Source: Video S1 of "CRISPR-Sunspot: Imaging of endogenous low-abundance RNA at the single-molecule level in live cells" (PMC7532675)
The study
The authors build CRISPR-Sunspot, an RNA-labelling method for live cells. A dead Cas9 (dCas9) carrying 24 copies of a peptide tag is directed by guide RNAs, together with short DNA oligonucleotides (PAMmers), to a chosen mRNA. The tag is bound by scFv-sfGFP, a green fluorescent antibody fragment, which is meant to amplify the signal. They test the method in U2OS cells and primary neurons.

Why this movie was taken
It is the non-targeting control for a live-imaging experiment on Camk2a mRNA. A cultured rat hippocampal neuron (from embryonic day 18, imaged at day 8 in vitro) received the labelling components with a control guide RNA and control PAMmer that do not target Camk2a. Single greyscale panel showing scFv-sfGFP fluorescence; the text says proximal dendrites, 10-50 µm from the cell body, were filmed. Spinning disk confocal, 60x oil objective. The printed clock runs from 0 to 60 s; the methods state 1 s intervals, but the file has 46 frames, so the exact frame spacing is unsure. Scale bar 10 µm.

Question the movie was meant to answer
How is the scFv-sfGFP signal distributed in the dendrite, and does it change over time, when the guide RNA has no Camk2a target?

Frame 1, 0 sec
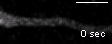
This is a stretch of proximal dendrite, about 35 µm long, from a young hippocampal neuron. Dendrites carry certain mRNAs away from the cell body for local translation. Camk2a mRNA, which encodes a synaptic kinase, is known from other work to be packed with proteins into granules that motors haul along microtubules, with long pauses between runs. In CRISPR-Sunspot, a guide RNA and PAMmer should hold tagged dCas9 on such an mRNA, and up to 24 scFv-sfGFP copies per dCas9 would make it a bright spot. Here neither guide nor PAMmer matches Camk2a, so the movie asks what the dendrite looks like when scFv-sfGFP, free or bound to untethered dCas9, has no intended RNA to gather on.

At the start, scFv-sfGFP fills the dendritic shaft as a diffuse, soluble protein would, with no compact spot standing clear inside it. It is strongest in the wide end, probably the side nearer the cell body, and fades as the dendrite narrows; a thicker process puts more cytoplasm in the optical section, so this gradient need not mean accumulation. The exception is a patch cut off by the field edge, nearly twice as bright as the wide end around it and nearer one margin than the middle, where thickness alone should peak. The faint mottling in the shaft could be detector noise or cytoplasm excluded by organelles. One frame cannot separate these from weak, real particles; persistence or directed movement would.

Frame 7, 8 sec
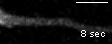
The dendrite keeps its diffuse filling of scFv-sfGFP over these 8 seconds, and no particle forms or travels along it. The mottling rearranges from frame to frame: a slightly brighter patch near the distal bend at 1-2 s is lost by 4 s, and the weak one there at 8 s cannot be linked to it. That favours detector noise and fast-moving molecules over stable granules, though dim or brief particles could still be missed.

The clock implies about 1.3 s per frame. Free scFv-sfGFP, and probably even dCas9 loaded with many copies, should diffuse micrometres in that time and blur into the background. A bright, paused mRNA granule would instead stay put across frames, and a motor-driven one should leave a trackable path; dendritic β-actin mRNA, for example, runs at about 1 µm/s (PMC9804286).

The patch at the proximal edge behaves differently from the mottling. It remains the brightest point of the dendrite in every frame, within about half a micrometre of its first position and nearer one margin, so it looks more like a lasting local concentration of scFv-sfGFP than thick cytoplasm or noise. The whole wide end also brightens by roughly a tenth while the distal part barely changes; a focus change or real inflow could do this.

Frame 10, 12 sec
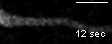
The dendrite still holds scFv-sfGFP as a diffuse cytoplasmic pool, and over these 4 seconds no particle settles in the shaft or moves along it. The signal still falls from the proximal to the distal end, and it is slightly stronger than at the start rather than bleached, so a bright particle would not have been hidden by fading.

Two places deserve a check. At the proximal edge, the patch present since 0 s is compact and bright at 10 s and softer at 9 and 12 s, but it holds its place and stays the brightest point throughout. Something that stays put while its sharpness varies fits a stationary concentration of scFv-sfGFP drifting slightly in focus, or noise on top of it, and it leaves no path into the shaft. At the distal bend, a weak patch at 12 s lies within about 1 µm of the one at 8 s, but it is not distinct in between. A dim, paused particle flickering in and out of focus is therefore possible, though chance mottling is at least as likely.

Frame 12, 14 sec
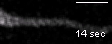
The dendrite keeps scFv-sfGFP as a diffuse pool, and nothing can be followed along the shaft in these 2 seconds.

At the distal bend, the weak patch from 12 s is gone at 13 s, when another appears about 3 µm further out; by 14 s the brightest distal mottle lies nearly 5 µm beyond that. Joining them into one moving granule would require roughly 2 to 4 µm/s. Some labelled mRNAs do run near 3 µm/s in dendrites (PMC6639396), so speed alone does not exclude it, but no compact object keeps its identity between frames. Unrelated fluctuations in a dim signal are more likely, and the case for a paused particle at the bend weakens.

The proximal-edge patch stands out again at 13 and 14 s in the place it has held since 0 s. It stays put and is cut off by the field edge. Thick cytoplasm next to the wider process could contribute, but a site this constant, and nearer one margin than the middle, suggests a stationary, non-specific scFv-sfGFP cluster.

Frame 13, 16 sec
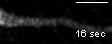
The dendrite did not visibly change over this single frame step: scFv-sfGFP still fills it as a diffuse pool, with the same fall from the wide proximal end to the thin distal part.

The brightest distal mottle of 14 s has faded without leaving a compact spot in its place, and the distal segment now looks fairly even. This adds to the case that those patches were chance fluctuations in a dim signal rather than a granule.

The proximal-edge patch is still there, as it has been in every frame since 0 s, without moving into the shaft. That makes detector noise an unlikely cause; a stationary, non-specific scFv-sfGFP cluster fits best, though thick cytoplasm beyond the edge may add to it. A weaker bright mottle now lies about 6 µm into the dendrite, where the wide end narrows into the shaft. It barely exceeds its surroundings, so only its return at that place, or a steady shift along the shaft, would make a particle credible.

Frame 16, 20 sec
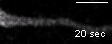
The dendrite keeps scFv-sfGFP as a soluble-looking pool over these 4 seconds, with the same proximal-to-distal fall and no particle travelling along the shaft. The mottle about 6 µm in at 16 s does not shift steadily outward; faint mottles lie within 1 µm of its place at 17 and 20 s, but not at 18 s, so they do not make a granule.

The proximal end is still the one place to watch. Its long-lived patch lies at the field edge at 16 and 17 s, stands as a compact spot about 0.7 µm inside it at 18 s, the clearest so far, and is dimmer and less compact close by at 20 s. This fits one loosely confined scFv-sfGFP cluster, perhaps dCas9 stuck non-specifically, moving slightly or going in and out of focus. A step this small cannot show transport. Brightening here can therefore occur without a Camk2a-matching guide, so one bright frame near the wide end would be weak evidence for labelled mRNA.

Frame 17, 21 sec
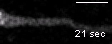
The dendrite still carries scFv-sfGFP as a diffuse pool, and no particle enters or travels along the shaft in this step. The change is at the proximal end, where two bright patches now lie at or just inside the field edge, about 2.5 µm apart across the width of the process. The lower one is near the 20 s patch, while the upper, cut off by the edge, stands out more than it did then.

Two patches across the process weaken the idea of one slowly wandering cluster. Thick, bright cytoplasm coming in and out of focus, or several non-specific scFv-sfGFP or dCas9 clusters, would fit better. Whether both persist should help separate these.

The thin distal segment looks narrower and kinked at the bend. Its signal is so dim that noise or a slight focus change could redraw its outline, so this is not evidence that the dendrite changed shape.

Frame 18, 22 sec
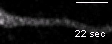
The dendrite still holds scFv-sfGFP as a diffuse pool, and nothing travels along the shaft in this step. At the proximal end, the two patches part ways: the lower one remains bright within about half a micrometre of its 21 s position, while the upper one fades but is not wholly lost. The lower site has been the brightest point of the dendrite in all but one sample since 0 s, which excludes pure noise there. A stationary, non-specific scFv-sfGFP or dCas9 cluster is the better reading, though thick cytoplasm at the field edge could add to it.

A mottle about 6.5 µm in lies close to the one seen at 16 s. After several frames without a distinct spot, this is a weak recurrence that chance could produce.

The distal segment has lost its narrow, kinked look and slopes smoothly again. Reversal within one step supports noise or focus, rather than remodelling of the dendrite.

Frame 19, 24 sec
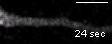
The dendrite still holds scFv-sfGFP as a diffuse pool along its length, and no compact particle travels through the shaft in this step. At the proximal end the lower patch is bright once more, now against the field edge and close to where it has been since 0 s, while the upper one stays weaker. Such persistence without entry into the shaft fits a stationary, non-specific cluster, not transport. The mottle 6.5 µm in has gone again, so its recurrence at 22 s was probably chance.

Beyond the distal bend, a broad, weak patch lies about 0.6 µm further out than one of the two mottles there at 22 s. That shift would suit a slow granule, but the patch is diffuse and could equally be paired with the other mottle, over 2 µm back, so this is not a track. A fainter blob lies just outside the dendrite there, at a place where weak signal has been present before, so a thin process such as a filopodium, filled with scFv-sfGFP and mostly too dim to see, is more likely than noise alone.

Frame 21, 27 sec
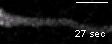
The dendrite still holds scFv-sfGFP as a diffuse pool, with the same proximal-to-distal fall and no convincing transport. At the proximal edge, the lower patch stays in place at 25 and 27 s, as it has since 0 s, while the upper one weakens and then becomes the brighter of the two. The lower patch is too persistent to be noise; a stationary, non-specific cluster is likely, with thick cytoplasm at the field edge perhaps adding to it.

Beyond the bend, a dim patch at 27 s lies almost 2 µm further out than the 24 s patch. That would imply about 0.7 µm/s, plausible for a motor-driven granule, but at 25 s there are two equally weak mottles and no distinct particle between, so a chance pairing is at least as likely. A small spot at the shaft's lower margin, about 10 µm in, appears only at 27 s. The blob outside the dendrite dims at 25 s and strengthens again at 27 s, as an out-of-focus filopodium might.

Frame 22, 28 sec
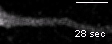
The dendrite still holds scFv-sfGFP as a diffuse pool, and nothing in this step continues as transport along the shaft. Beyond the bend, a dim patch lies only about 0.3 µm from the one at 27 s. A granule moving at the suggested 0.7 µm/s should have gone nearly 1 µm further, so the run is not supported. A pause would fit, but other mottles of similar strength now lie further out, and none is distinct enough to track.

At the proximal edge, the upper patch has faded while the lower site stays bright in its long-held place. That still fits a stationary, non-specific cluster, although the field edge hides part of it. The spot 10 µm in has gone, as expected of noise or a brief fluctuation.

Faint blobs also appear outside the dendrite. The one above the distal segment is new and may be noise. Another, beside the shaft about 12.5 µm in, returns to a place where weak signal stood at 2, 9, 22 and 24 s, so it is probably part of a thin side process such as a filopodium that also holds scFv-sfGFP.

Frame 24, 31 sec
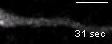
The dendrite still holds scFv-sfGFP as a diffuse pool in the shaft, and the proximal site looks more than ever like a real cluster. The lower patch tightens into a compact bright spot at 29 s and stays so at 31 s, shifting by only a few tenths of a micrometre and about twice as bright as the wide end around it. Thick cytoplasm alone should give a broader glow centred on the process, whereas this spot lies nearer one margin and has kept its place since 0 s. I therefore favour a stationary, non-specific cluster, perhaps aggregated scFv-sfGFP or dCas9 held by something unintended. The field edge still hides part of it. The upper patch brightens at 29 s and fades by 31 s, so the two need not share a cause.

Elsewhere, mottles about 9 µm in and at the distal bend at 31 s have no clear counterpart at 29 s, so neither is a track. The blob above the distal segment was gone by 29 s, as noise would be.

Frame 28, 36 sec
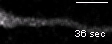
The dendrite still holds scFv-sfGFP mainly as a diffuse pool, with the same proximal-to-distal fall. At the proximal edge, the lower patch softens at 32 s, weakens by 35 s, when the upper one is briefly brighter, and is compact and bright again at 36 s, all within about half a micrometre. After more than half a minute in place without entry into the shaft, a stationary, non-specific cluster, flickering with focus or noise, remains my preferred reading, though the field edge still limits it.

The mid-shaft offers the most tempting run so far: mottles near the lower margin lie about 9 µm in at 31 s, 10.7 at 33 s, 11.7 at 35 s and 13.5 at 36 s, roughly 0.8 µm/s and motor-like. But none is distinct at 32 s, the one at 35 s is broad, and another equally bright patch sits near 10 µm at 36 s. Chance linking is at least as likely; continued outward steps would be needed to believe it.

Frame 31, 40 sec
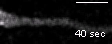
The dendrite keeps scFv-sfGFP as a diffuse pool, and the tempting mid-shaft run ends here. A granule moving at 0.8 µm/s from 13.5 µm should stand near 14.5 µm at 37 s and about 17 µm at 40 s. No distinct particle continues outward. The shaft is instead rather dim near 13 µm at 37 s, with broader brightness nearer the cell-body side. A pause does not rescue the run, so chance linking is now the better explanation.

At the distal bend, a small patch appears at 37 s, another lies almost 2 µm nearer the proximal end at 39 s, and only a weak smear remains at 40 s. An inward step is conceivable, but two unlike patches do not make a track.

At the proximal edge, the lower patch stays bright through 40 s, 40 seconds after it was first seen there, still consistent with a stationary, non-specific cluster. The upper patch strengthens again at 39 and 40 s, so focus changes or bright cytoplasm near the field edge probably also contribute to this signal.

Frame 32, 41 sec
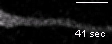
The dendrite still holds scFv-sfGFP as a diffuse pool with the same proximal-to-distal fall, and no particle travels along the shaft in this step. At the proximal edge, the compact lower patch of 40 s fades to a weak glow among several mottles, yet it is still the brightest place in the dendrite. It dimmed at 35 s and recovered, so one weak sample does not show that a cluster dispersed. A cluster leaving focus or drifting slightly past the edge would look the same.

Near the distal bend, a small dim gap lies in nearly the same place at 40 and 41 s. An organelle such as a mitochondrion, which would exclude scFv-sfGFP, could cause this, but the signal there is so weak that video compression and noise can produce such a gap, so I would not read it as a structure. The mottles around it do not pair up, and a weak patch at the far distal end is new, so neither suggests transport.

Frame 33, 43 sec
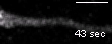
The dendrite still holds scFv-sfGFP as a diffuse pool with the same proximal-to-distal fall, and nothing travels along the shaft. At the proximal edge the upper site is now compact and the brightest yet seen there, while the lower one stays moderately bright in its usual place. A single cluster could cross the roughly 2.5 µm between them, but both sites hold signal now and have been bright together before. Two non-specific clusters moving in and out of focus, or bright material just beyond the field edge at the upper site, fit better. The lower cluster need not have moved.

At the distal bend, the dim gap has largely filled, leaving only a faint trace near its old place, so a stable organelle gains little support. A soft patch just proximal to it lies about 0.6 µm further out than a broader one at 41 s. Slow movement is possible, but flicker in a dim signal would look the same.

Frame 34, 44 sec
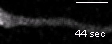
The dendrite still holds scFv-sfGFP as a diffuse pool with the same proximal-to-distal gradient, and no particle can be followed along the shaft. At the proximal edge the balance flips back within one step: the lower site is bright again close to its old position, while the compact upper spot of 43 s falls to a broad glow. That return argues against the lower cluster having dispersed at 41 s. Two sites taking turns fits non-specific clusters moving in and out of focus. However, the whole wide end now glows broadly, so thick cytoplasm at the field edge remains a good alternative.

Near the distal bend, the soft patch of 43 s weakens, and a dim mottle lies about 1.3 µm further out. One step at about 1 µm/s would suit a motor-driven granule, but the new mottle is fainter and some weak signal remains near the old place. The slow outward shift suggested at 43 s therefore gains no real support, and flicker explains both.

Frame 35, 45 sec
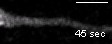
The dendrite still holds scFv-sfGFP as a diffuse pool with the same proximal-to-distal gradient, and no particle travels along the shaft. At the proximal edge, the lower site is now compact and very bright, close to its 44 s position, while the upper site is also distinct. Seeing both at once argues against one cluster hopping between them. Two non-specific scFv-sfGFP or dCas9 clusters would fit, as would bright material just beyond the field edge, and neither patch enters the dendrite.

Near the distal bend, the dim mottle of 44 s gives way to a broader patch only a few tenths of a micrometre away. A granule moving at 1 µm/s should have gone further, so the suggested run is not supported; a pause is possible, but the patch is too diffuse to identify as the same object. The far distal segment again looks thinner, as it did at 21 s before recovering in one step, so dim signal or focus explains this better than a change in shape.

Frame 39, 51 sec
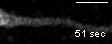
The dendrite still holds scFv-sfGFP as a diffuse pool with the same proximal-to-distal fall, and no particle travels along the shaft over these 6 seconds. At the proximal edge, the compact lower spot of 45 s dims by 47 s and is weak at 48 s. A patch returns at 49 s about 1 µm inside the edge, and by 51 s much of the wide end glows, still brightest near there. This is an inward shift of about half a micrometre, with the spot softening as it goes. A long-lived, non-specific cluster slipping a little out of focus, or a slight movement of the dendrite or stage, would explain both; cytoplasm moving through focus adds to the broad glow. It is far too small and slow to count as motor-driven transport.

Near the distal bend, weak patches appear about 1 µm inward at 48 s, more than 1 µm outward at 49 s, and slightly inward again at 51 s. This back-and-forth, with no lasting distinct particle, fits flicker better than motor-driven transport. The far distal segment has regained its fuller width, again pointing to dim signal or focus rather than a change in the dendrite's shape.

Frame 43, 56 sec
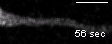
The dendrite still holds scFv-sfGFP as a diffuse pool with the same proximal-to-distal fall, and no particle can be followed with confidence. In the wide end, bright signal reaches about 3.5 µm inside the edge at 52 s, but the brightest patch lies at 1 to 1.6 µm by 54 and 55 s and is compact near 1.2 µm at 56 s. The lower spot has thus settled about half a micrometre further in than before 45 s. The outline of the wide end has shifted the same way by a similar amount, so slight movement of the dendrite or stage explains most of this, not transport of the spot through the dendrite. Its return to a compact shape fits a confined, non-specific cluster going in and out of focus.

Near the distal bend, weak patches at 54, 55 and 56 s each lie 2 to 2.5 µm further out. That implies 1.5 to 1.9 µm/s, within the range of motor-driven mRNA. However, another mottle remains near the 54 s position at 55 s, and none is compact throughout. Chance pairing is the likelier explanation.

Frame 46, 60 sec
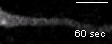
The dendrite ends the minute with scFv-sfGFP still spread as a diffuse, soluble-looking pool that falls from the wide proximal end. There is no bleaching; the wide end is now nearly a third brighter than at 0 s, most of that gained in the first 20 s, while the distal part hardly rose. Near the bend, the fast outward run of 54 to 56 s is not extended: the distal segment is nearly even at 58 s, and the patch beyond the bend at 60 s has no clear predecessor.

The proximal lower spot stays compact and brightest from 56 to 60 s, shifting by only 0.2 to 0.3 µm and standing about 1 µm clear of the field edge. It is round, just over 1 µm across and about twice as bright as its surroundings, as fluctuating thick cytoplasm should not be. A confined, non-specific scFv-sfGFP or dCas9 cluster is likely, though its identity is unknown.

Without a Camk2a-matching guide, then, this dendrite shows no trackable transport, but one bright stationary spot can still occur. Stillness alone would not set it apart from labelled mRNA: about half of the reporter mRNA granules in one dendrite study stayed still for a minute (PMC6639396). The number of bright spots, and movement where it occurs, would be stronger evidence than one bright spot.

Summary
CRISPR-Sunspot makes an mRNA visible by concentrating scFv-sfGFP on guide-directed, tagged dCas9. In this control neuron, neither guide nor PAMmer matches Camk2a, so any scFv-sfGFP, free or on untethered dCas9, should stay spread through the cytoplasm. That is mainly what the dendrite shows. From 0 to 60 s, a diffuse pool fills the shaft and falls from the wide, probably cell-body end toward the thin distal part. It does not bleach: the wide end gains nearly a third, mostly in the first 20 s, and the distal part about 5%.

Mottles in the shaft appear and vanish between samples, with no memory from one frame to the next. Apparent outward runs at 31-36 s and 54-56 s were not extended, and such runs are no commoner than chance linking would give.

The wide end is the exception. A compact site near one margin is there from 0 s and is the dendrite's brightest point in 41 of 46 frames, about twice as bright as its surroundings. A second site about 2.5 µm away, at the field edge, outshines it only briefly. The main site shifts inward by about half a micrometre after 47 s, largely together with the outline of the dendrite. A confined, non-specific cluster is likely, but its identity is unknown.

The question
Without a Camk2a-matching guide, scFv-sfGFP is distributed mostly diffusely, and the pattern hardly changes over the minute. The frames at 0, 20, 28 and 60 s show the same filled shaft and fall in signal, with modest brightening toward the wide end. Local brightness there flickers, as at 43 s (upper site) and 60 s (lower site), without trackable transport into the shaft.

The paper's companion movie with the Camk2a guide looks very different: roughly ten compact spots stand at more than twice the diffuse level, the brightest at about five times, and most stay within 1 to 2 µm for a minute. So the number and brightness of spots, rather than movement, separate the two dendrites most clearly. Display scaling may differ, this signal is dim, sampling is about 1.3 s, and each condition is one dendrite, so the movies cannot show how specific the labelling is in general.

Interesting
1. A bright site at the wide end persists from 0 to 60 s. It could be aggregated scFv-sfGFP, dCas9 held on an unintended RNA, or material in a lysosome. The SunTag scFv was engineered against aggregation (PMC6610143), which makes aggregation less expected but not impossible. I am fairly sure it is a real cluster, but not of its identity. Omitting guide or dCas9, adding a lysosome marker, and bleaching the spot to measure exchange would test this.

2. The dendrite brightens early, more at the wide end than distally. Focus settling or acquisition could cause this, and the companion dendrite also brightens, by about a tenth, which favours that; real inflow of scFv-sfGFP is the alternative. The gradient itself probably follows cytoplasmic volume. Imaging a soluble red protein alongside and taking the ratio would separate these.

3. Faint blobs beside the dendrite are not all noise. Over the whole minute, weak signal adds up to several thin processes flanking the shaft, for example about 12.5 µm in. They are probably filopodia of this young dendrite, holding too little scFv-sfGFP to see in single frames, though thin neurites of a neighbouring labelled cell are possible. A membrane marker and longer exposures would test it.

